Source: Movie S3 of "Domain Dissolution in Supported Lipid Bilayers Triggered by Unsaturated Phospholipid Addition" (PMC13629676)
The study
The authors burst giant unilamellar vesicles on glass to make flat, single-bilayer patches with liquid-ordered (Lo) and liquid-disordered (Ld) phases, add liposomes of chosen composition, and film the patches by fluorescence microscopy. There are no cells.

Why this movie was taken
It tests a patch with a different starting Lo/Ld area ratio, probably DOPC/DPPC/cholesterol 19:55:25 (rich in Lo; the other candidate is 54:30:16, poor in Lo). Unlabelled DOPC liposomes are added; the moment of addition on the clock is not stated. Three panels show the same field: left (TRITC), TR-DHPE, red, marks Ld; middle (FITC), TopFluor-cholesterol, green, marks Lo; right, overlay. The printed clock runs from 00:00:00 to 00:08:06, about 2 s per frame if read as h:min:s. Scale bar 5 µm.

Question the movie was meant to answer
What happens to the patch and to the two labelled phases over time after DOPC liposomes are added?

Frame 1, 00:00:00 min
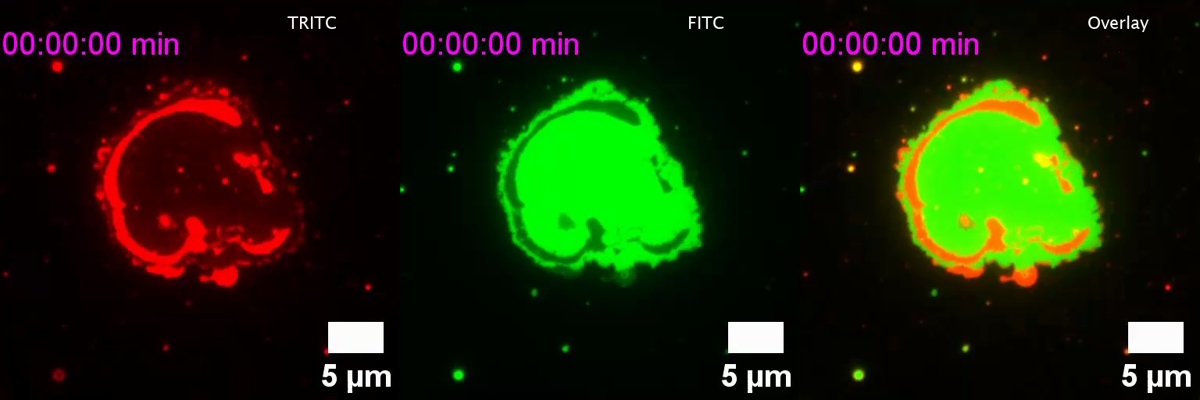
The system is a single lipid bilayer lying on glass, left when a giant vesicle burst and flattened. Its saturated DPPC packs with cholesterol into the tighter Lo phase, while unsaturated DOPC dominates the looser Ld phase. Both phases are normally fluid, so lipids diffuse within them and partition between them, and line tension favours short, smooth boundaries, although friction and pinning on the glass can hold irregular shapes. Adding DOPC liposomes asks whether incoming unsaturated lipid enters the patch, expands Ld, spreads the membrane or dissolves Lo. Because the liposomes are unlabelled, their arrival can be read only through the patch's response.

Here the patch, roughly 19 µm across, is clearly phase separated and mostly Lo, which fits the Lo-rich mixture. TopFluor-cholesterol fills a broad central domain and a ragged outer rim; TR-DHPE marks Ld as a long curved band between them, with shorter strips and small lobes at the lower edge. TopFluor-cholesterol is dimmer but still present in the band, so it is enriched in Lo rather than exclusive to it. The smooth inner boundary suggests line tension acting on fluid membrane, and the jagged perimeter probably reflects rupture and pinning. Spots bright for both dyes are probably attached vesicles or membrane remnants. This frame alone cannot show whether liposomes have already arrived.

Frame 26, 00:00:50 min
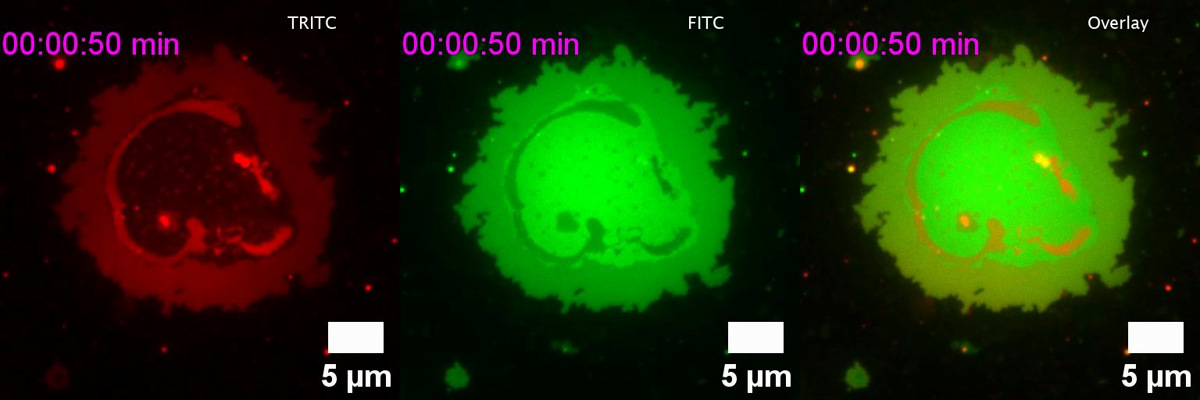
Unlabelled DOPC has evidently reached the patch and is building new bilayer at its edge. Growth starts slowly: small tongues and reshaped Ld lobes appear at the lower edge from about 6 to 12 s with only 1–3% more area, then the whole perimeter advances from about 16 s. By 50 s the patch is about 25 µm across, some 1.6–1.7 times its starting area. Liposomes probably rupture and merge at the exposed edge, and the jagged front fits local additions and pinning. Isolated remnants also swell into small patches, which favours liposome uptake over simple spreading.

The new membrane carries both TR-DHPE and TopFluor-cholesterol. The dyes must therefore have come from the original patch, so bilayer continuity lets lipids flow out and dilute. The old Ld band loses TR-DHPE and the Lo rim and centre lose TopFluor-cholesterol, perhaps with some bleaching. The large domains hold their positions, but the rim is fading into the new membrane. Inside the Lo domain, TR-DHPE specks multiply and small TopFluor-poor spots show up from about 36–42 s. Several coincide, so these are probably nascent Ld domains rather than holes, although the saturated Lo signal could have hidden earlier ones.

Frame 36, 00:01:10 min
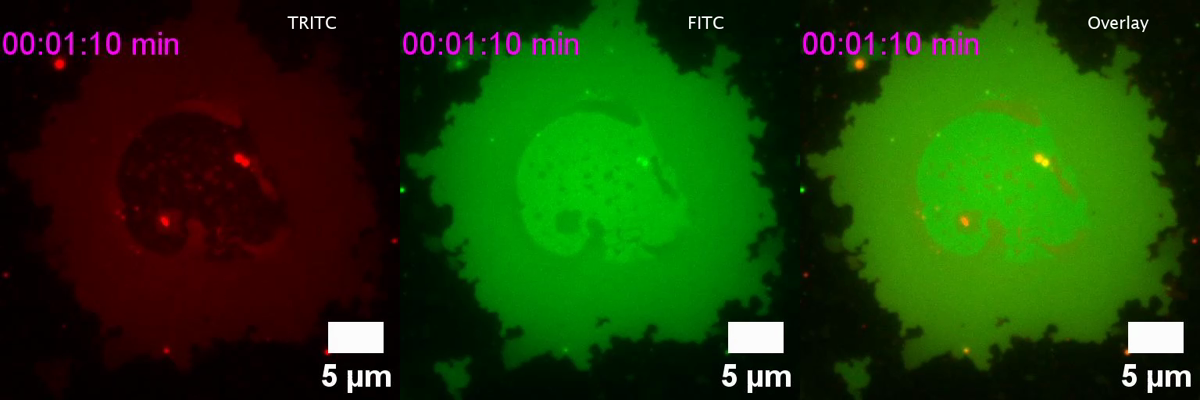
DOPC is still feeding the edge, and the patch has grown from about 25 to roughly 31 µm across, about 1.6 times the area of 20 s earlier. The front advances in jagged lobes that enclose bare gaps, and some of these then fill, as expected if liposomes keep rupturing and fusing at exposed edges.

Inside, the outer Lo rim has dissolved. Without that barrier, much of the old Ld band merges with the new membrane as its TR-DHPE dilutes; only faint remnants persist. The thin rim probably went first because fluid membrane on both sides gave its DPPC and cholesterol a short way out. The Lo core keeps its outline and still excludes TR-DHPE, but its TopFluor-cholesterol falls toward the level of the surrounding membrane. Bleaching alone should preserve that ratio, so sterol is probably leaving the core. Its TR-DHPE specks have broadened slightly, supporting growing Ld domains. The brightest spots barely dim, so they are probably attached vesicles with little lipid exchange.

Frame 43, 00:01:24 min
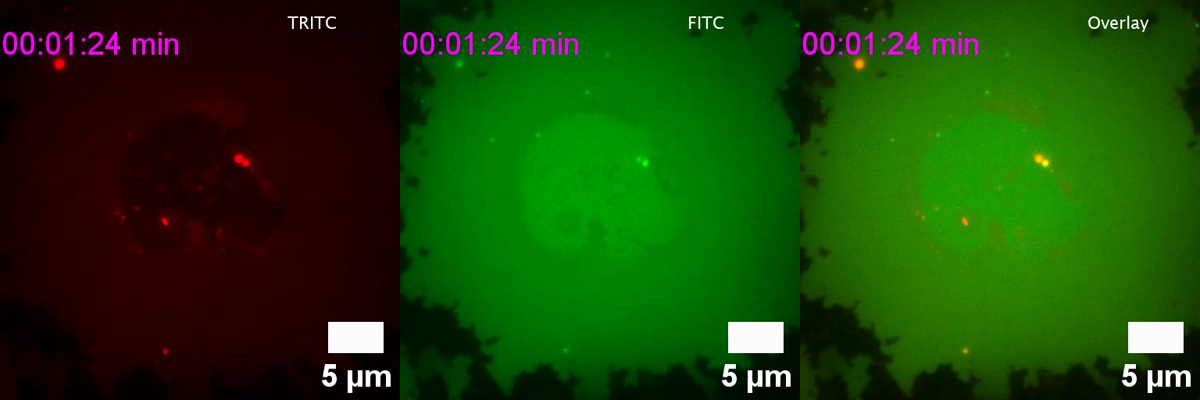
DOPC uptake has carried the bilayer beyond most of the field, leaving bare glass mainly in scattered pockets near the corners and margins. The edge still advances by lobes that trap gaps and then close them. Where bays fill beside the patch, some new membrane starts out dimmer than its neighbour and then blends in, as expected if unlabelled DOPC forms the bilayer first and dyes diffuse in from the older membrane.

The Lo core is fading in place. Its outline barely retreats, but TR-DHPE outside falls toward the core's level while TopFluor-cholesterol inside nears that of the surroundings, most clearly in the last few seconds. Attached bright spots stay sharp, so defocus is an unlikely cause. DOPC is probably mixing into the core as DPPC and cholesterol leave. Its internal specks and old Ld remnants also lose contrast; the nascent Ld domains may be merging with their softening surroundings, or becoming too small or weakly contrasted to resolve. Mixing is incomplete, since the core still partly excludes TR-DHPE.

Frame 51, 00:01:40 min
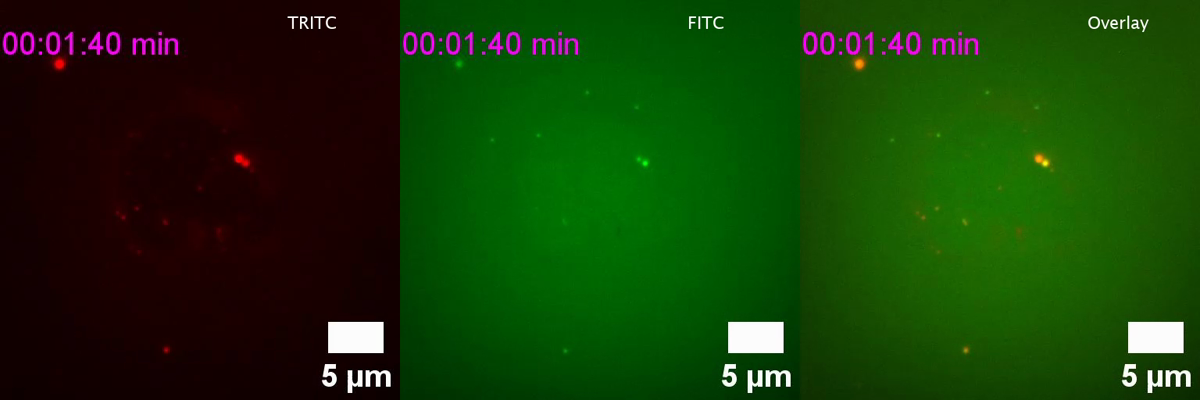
The bilayer closes over the last bare glass in view, and the Lo core loses most of its distinct identity. The corner and margin gaps shrink quickly and are gone by about 1:34. With no exposed edge left in the field, further DOPC must enter by fusing with intact membrane or by flowing in from edges outside it.

The core still fades in place rather than shrinking inward, so its composition is probably changing throughout. TopFluor-cholesterol becomes almost continuous across the old boundary by 1:38 to 1:40, and the Ld lobes at the core's lower side blend away. TR-DHPE still leaves a faint shadow of the core, so some ordered, probably DPPC-rich membrane may persist after the sterol contrast is nearly lost. Both dyes dim overall, through dilution and probably bleaching.

One TR-DHPE spot in the lower core dims strongly while the brightest pair persists, so the attached remnants probably differ in how well they exchange lipid with the bilayer.

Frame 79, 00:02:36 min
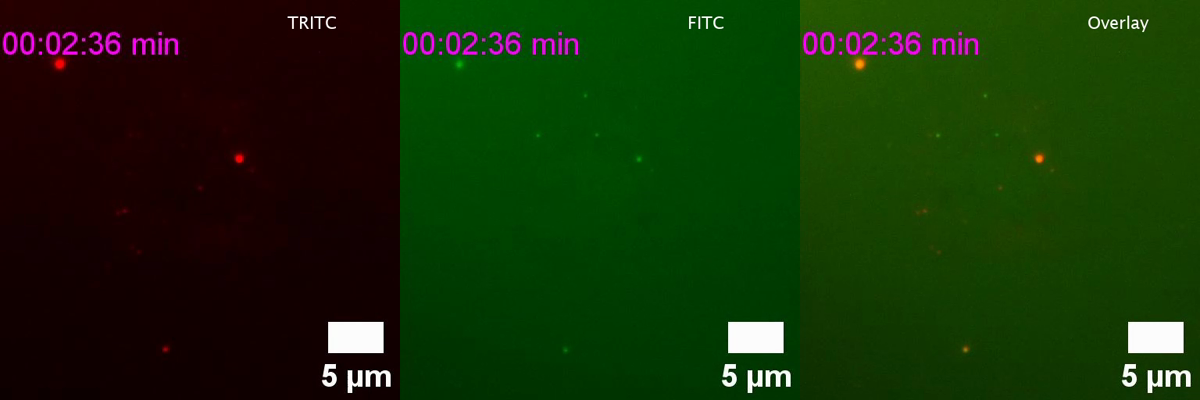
The membrane is still mixing: DOPC has diluted the Lo core until TopFluor-cholesterol no longer outlines it and TR-DHPE does so only faintly. TopFluor-cholesterol keeps a broad central excess without a sharp edge, which roughly halves by 2:00 and is only a few per cent by 2:36, as expected if sterol dye diffuses outward through continuous fluid bilayer. TR-DHPE evens out more slowly. It stays concentrated in a blurred ring where the Ld band lay, about 30% above the surroundings at 1:40 and still nearly 20% at 2:36, so the core remains a faint dip inside the ring. Any ordered membrane left there is probably dissolving, or present as domains too small to resolve.

A compact Ld remnant below the core lasts longest: it is still about 30% richer in TR-DHPE than its surroundings at 2:34.

TR-DHPE also stops falling at about 2:18 and begins to rise, first along one margin of the field. Dye is probably arriving through bilayer that has joined other labelled patches out of view.

The brightest pair loses its more TopFluor-rich member by 1:50, through fusion or detachment. A TopFluor-rich spot appears at changing positions over the old patch, probably a loosely tethered vesicle, whereas most others stay fixed.

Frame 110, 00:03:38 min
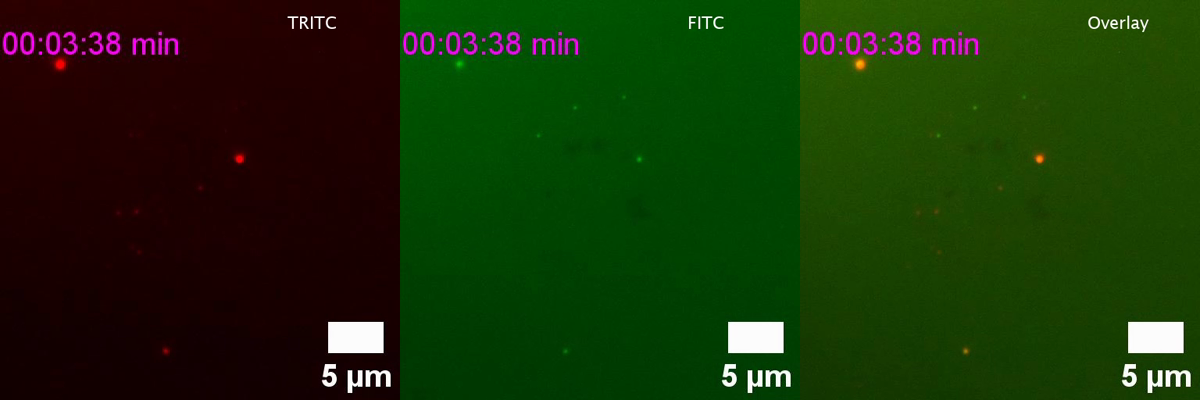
The bilayer is approaching full mixing, but small patches within the area of the old core now hold less TopFluor-cholesterol than their surroundings. They emerge gradually: one near the core's side is detectable by about 2:24, a pair higher up and one below the bright attached remnant by 2:30–2:36. The first fades from about 3:00, while the others deepen until about 3:30. They are only about 1–2.5 µm across and roughly 10% dimmer than their surroundings, with no TR-DHPE enrichment, so they are not old Ld remnants and do not fully exclude dye.

Lipid dye on glass diffuses at about 1.3 µm²/s [PMC9097520], so a fluid patch this small should refill within seconds. Persistence for tens of seconds suggests gel-like DPPC clusters finer than the resolution; DPPC gel in DOPC/DPPC bilayers at 25 °C appears as dye-poor areas [PMC10178265]. Clusters of tiny defects could look similar.

The old Ld ring and core shadow meanwhile nearly disappear in TR-DHPE. Across the field TR-DHPE rises by about a fifth and TopFluor-cholesterol by a few per cent, strongest toward one margin, while the brightest remnants do not brighten. Dye is therefore probably flowing in from labelled membrane outside the view.

Two TopFluor-rich spots wander while others stay fixed, which supports loosely tethered vesicles.

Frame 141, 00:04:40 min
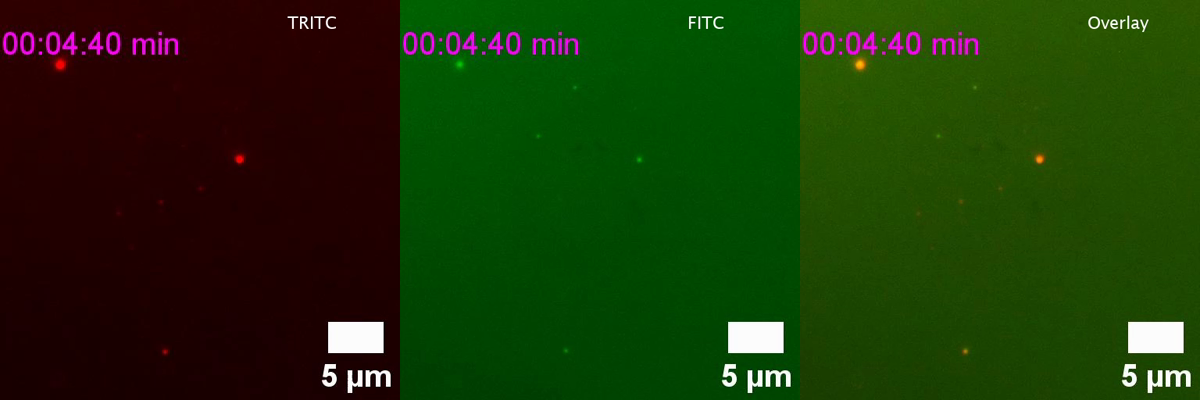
The membrane is now losing most of the small TopFluor-poor patches, so its composition is still evening out. The patch below the bright attached remnant fades in place and is barely detectable by about 4:40, while the pair higher up weakens to a faint trace. TopFluor-cholesterol around them rises by almost a tenth over this minute and the patches catch up with it, so dye-bearing membrane is replacing them rather than the surroundings bleaching.

This decay over tens of seconds is far slower than dye diffusion across 1–2.5 µm of fluid bilayer. It fits gel-like DPPC slowly dissolving into the DOPC-rich fluid, though defects slowly healing would look much the same. Any gel was therefore probably a transient step in mixing.

TR-DHPE also climbs, by about 16% across the field, and stays higher toward the margin where the rise began. The bright remnants do not brighten with it, so stronger illumination is unlikely and inflow of labelled lipid from outside the view remains the best guess.

One TR-DHPE spot wanders several micrometres between neighbours that stay fixed, so loose tethering is not limited to TopFluor-rich vesicles. One of the two wandering TopFluor-rich spots moves away from the old patch and is last seen at about 4:02.

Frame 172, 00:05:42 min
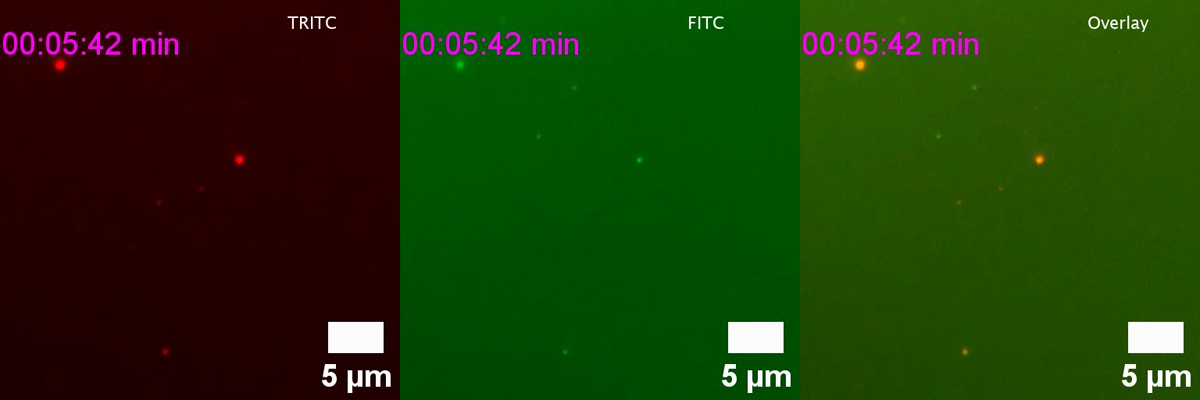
The bilayer loses its last visible local contrast but has not stopped exchanging lipid. The faint pair of TopFluor-poor patches blends into its surroundings by about 5:10. This completes the slow fading noted at 4:40 and fits leftover gel-like DPPC dissolving into the DOPC-rich fluid, although healed defects remain possible. Neither dye now outlines a domain, so Lo/Ld separation is gone at this resolution; smaller domains cannot be excluded.

Both dyes keep rising, TR-DHPE by about a tenth and TopFluor-cholesterol by about 7% in this minute, most strongly on the side of the field that was dimmer. The remaining broad gradient is therefore flattening, as expected if labelled lipid from neighbouring membrane is still spreading through a continuous bilayer. This inflow hides any bleaching or further dilution by unlabelled DOPC.

Among the attached remnants, one of three faint TR-DHPE spots is gone by 4:46, through fusion, detachment or merging with its neighbour. A remaining spot shifts by about 1.5 µm and back while the next stays fixed, as expected for a loosely tethered vesicle. The TopFluor-rich spots now stay put, and the brightest remnants keep their dye, so they probably still exchange little lipid with the bilayer.

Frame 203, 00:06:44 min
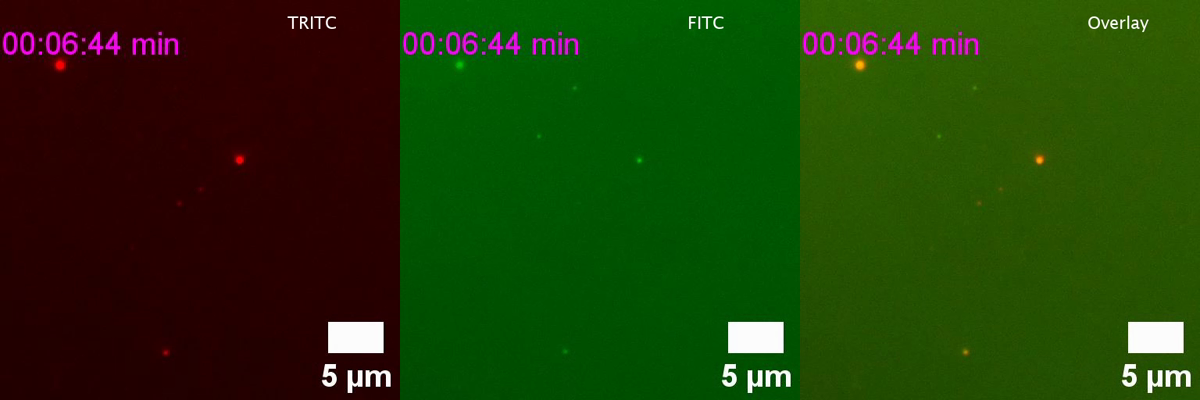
The bilayer remains in its mixed state: no Lo, Ld or TopFluor-poor patch reappears. If DPPC and cholesterol were still concentrated enough to demix on a visible scale, fluid membrane would have had time to form new domains. DOPC has therefore probably diluted them below that point, although domains too small to resolve remain possible. Both dyes still creep up, TR-DHPE by about 8% and TopFluor-cholesterol by about 4% this minute, more slowly than before. Inflow of labelled lipid from outside the view is thus probably nearing balance, and unlabelled DOPC could still exchange unseen.

The one clear local change is in an attached remnant. The faint TR-DHPE spot that shifted earlier now drifts about 2 µm toward its fixed neighbour, mostly by 6:12, then stays within a fraction of a micrometre, still separate. This stop-and-go motion fits a loosely tethered vesicle or lipid aggregate wandering and then catching on the surface. The other remnants stay put and bright, so lasting exchange with the bilayer is still slight.

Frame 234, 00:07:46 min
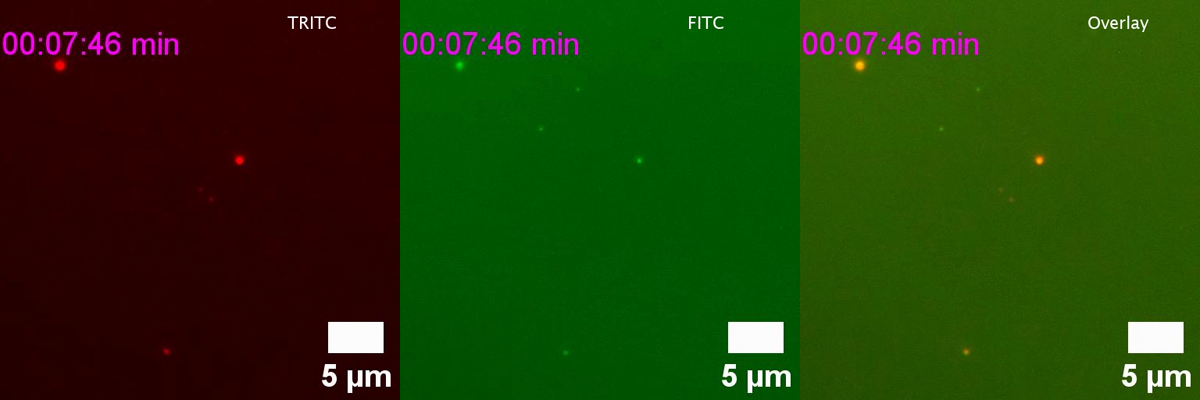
The bilayer remains in its mixed state. No Lo, Ld or TopFluor-poor patch returns, which supports the earlier view that DOPC has diluted DPPC and cholesterol below visible demixing. The slow rise in both dyes is levelling off, to about 6% for TR-DHPE and 2–3% for TopFluor-cholesterol over this minute, so labelled lipid entering from outside the view is probably close to evenly spread. Continued exchange of unlabelled DOPC would still go unseen.

Only the attached remnants move. The faint TR-DHPE spot resumes its drift, reaches its fixed neighbour by about 7:10, lies against it until about 7:26, then moves past and ends more than a micrometre away on the other side. The two are briefly unresolved but separate again, so they probably only touch, or pass within the resolution limit, as separate vesicles or lipid aggregates without fusing.

One TopFluor-rich spot strays roughly 2.5 µm and comes most of the way back, as if on a loose tether, while the other creeps less than a micrometre. Their stillness at 5:42 was therefore a pause, not permanent anchoring. The brightest remnants stay fixed and keep their dye.

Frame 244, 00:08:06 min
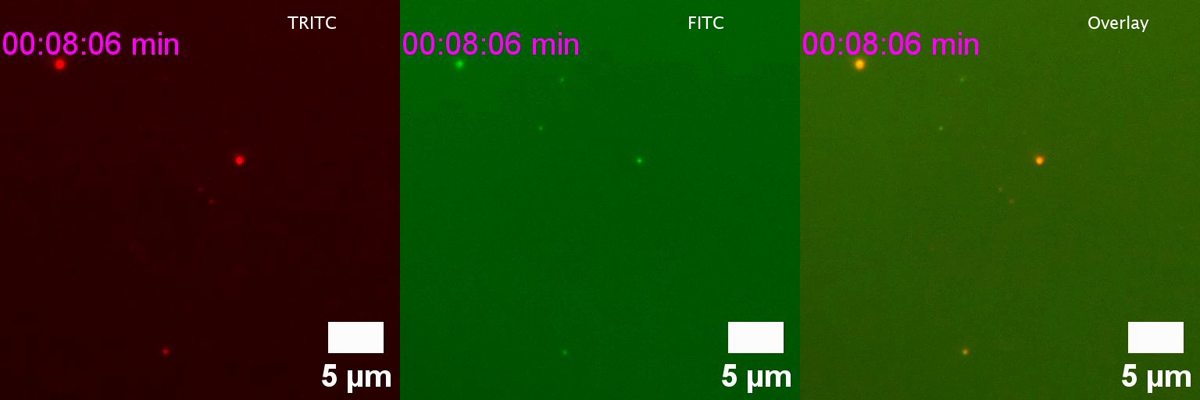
The bilayer stays mixed to the end of the recording: neither dye outlines a domain, no TopFluor-poor patch returns, and over these last seconds both dyes are at last nearly level. More than two minutes without visible demixing supports an end state in which DOPC has diluted DPPC and cholesterol too far for visible Lo/Ld separation, although nanoscale domains and exchange of unlabelled DOPC would be missed. The level is well above the minimum reached near 2:18–2:50, so the final membrane probably also holds labelled lipid from outside the view. The core faded in place after the patch grew, so the Lo phase was probably dissolved by lipid mixing through continuous membrane rather than pushed aside or shrunk from its edge.

Only the attached remnants move. One TopFluor-rich spot wanders back and forth, ending nearly 2 µm away, while the other stays put. The faint TR-DHPE spot that passed its neighbour now jitters by about half a micrometre but remains 1–2 µm from it, as expected for a vesicle or aggregate caught again on a short tether. The brightest remnants still keep their dye, so they probably remain largely separate from the bilayer's lipid pool.

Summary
The system is a single, phase-separated bilayer on glass, whose fluid lipids exchange with DOPC delivered by unlabelled liposomes. At 0:00 the roughly 19 µm patch was mostly Lo, marked by TopFluor-cholesterol, with TR-DHPE marking a curved Ld band. New bilayer grew slowly at its edge from about 6 s and all round from about 16 s, probably as liposomes ruptured and fused there. The patch reached about 25 µm by 0:50 and 31 µm by 1:10, and the last bare glass in view closed by about 1:34. Both dyes spread from the old patch into the new membrane, showing that the two were continuous. The thin outer Lo rim dissolved by 1:10. The Lo core faded in place, losing its sterol edge by 1:40 and nearly all its sterol excess by 2:36; TR-DHPE left over from the Ld band evened out more slowly, by about 3:40–4:00. Small, slightly TopFluor-poor patches emerged from about 2:24 and were gone by about 5:10. From about 2:18 TR-DHPE, and later TopFluor-cholesterol, rose across the field, probably through inflow from labelled membrane out of view. The bilayer stayed mixed until 8:06, probably because DOPC had diluted DPPC and cholesterol below visible demixing.

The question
After DOPC uptake the patch expands past the field and both labelled phases disappear into one nearly uniform membrane. Ld does not simply enlarge as a distinct domain: TR-DHPE dilutes outward, while Lo loses TopFluor-cholesterol and its exclusion of TR-DHPE. The movie answers clearly for visible phases: 0:00 shows separation, 1:24 shows expansion with a fading core, and 5:42 and 8:06 show the mixed state. In a companion movie with liposomes of the patch's own composition, the domains are still visible after 20 min of imaging, so growth and bleaching alone do not erase them. A companion patch that starts mostly Ld also ends mixed. The movie answers only partly on mechanism. Liposomes are invisible, their addition time is unstated, nanoscale domains would be missed, and late dye inflow means the final brightness does not measure this patch's dilution. With one patch per movie, the effect of the starting Lo/Ld ratio on the rate stays open.

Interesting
First, patches about 10% poorer in TopFluor, without TR-DHPE enrichment, emerged inside the old core (deepest near 3:38) and lasted one to two minutes or more. They could be fine gel-like DPPC clusters formed as cholesterol left, or clusters of tiny defects. I am fairly sure they are not Ld, but unsure which of these they are. Atomic force microscopy, FRAP or warming above DPPC's melting point could distinguish them.

Second, both dyes rose after their minimum near 2:18–2:50, TR-DHPE nearly doubling and TopFluor-cholesterol gaining almost a third, from one margin first and while the bright remnants did not brighten in TR-DHPE. Labelled neighbours joining the same bilayer would do this. I am sure of the rise and fairly sure it is not illumination, but the source is out of view. A wider field or a truly isolated patch would test it.

Third, the core faded within an almost fixed outline (1:24), and TR-DHPE unevenness outlasted the sterol contrast. Sterol may leave before DPPC-rich order dissolves, or TR-DHPE may simply leave the old Ld band slowly. I am fairly sure of the fading in place and less sure of the cause, because the dyes are proxies. Laurdan imaging with labelled DPPC would test it.

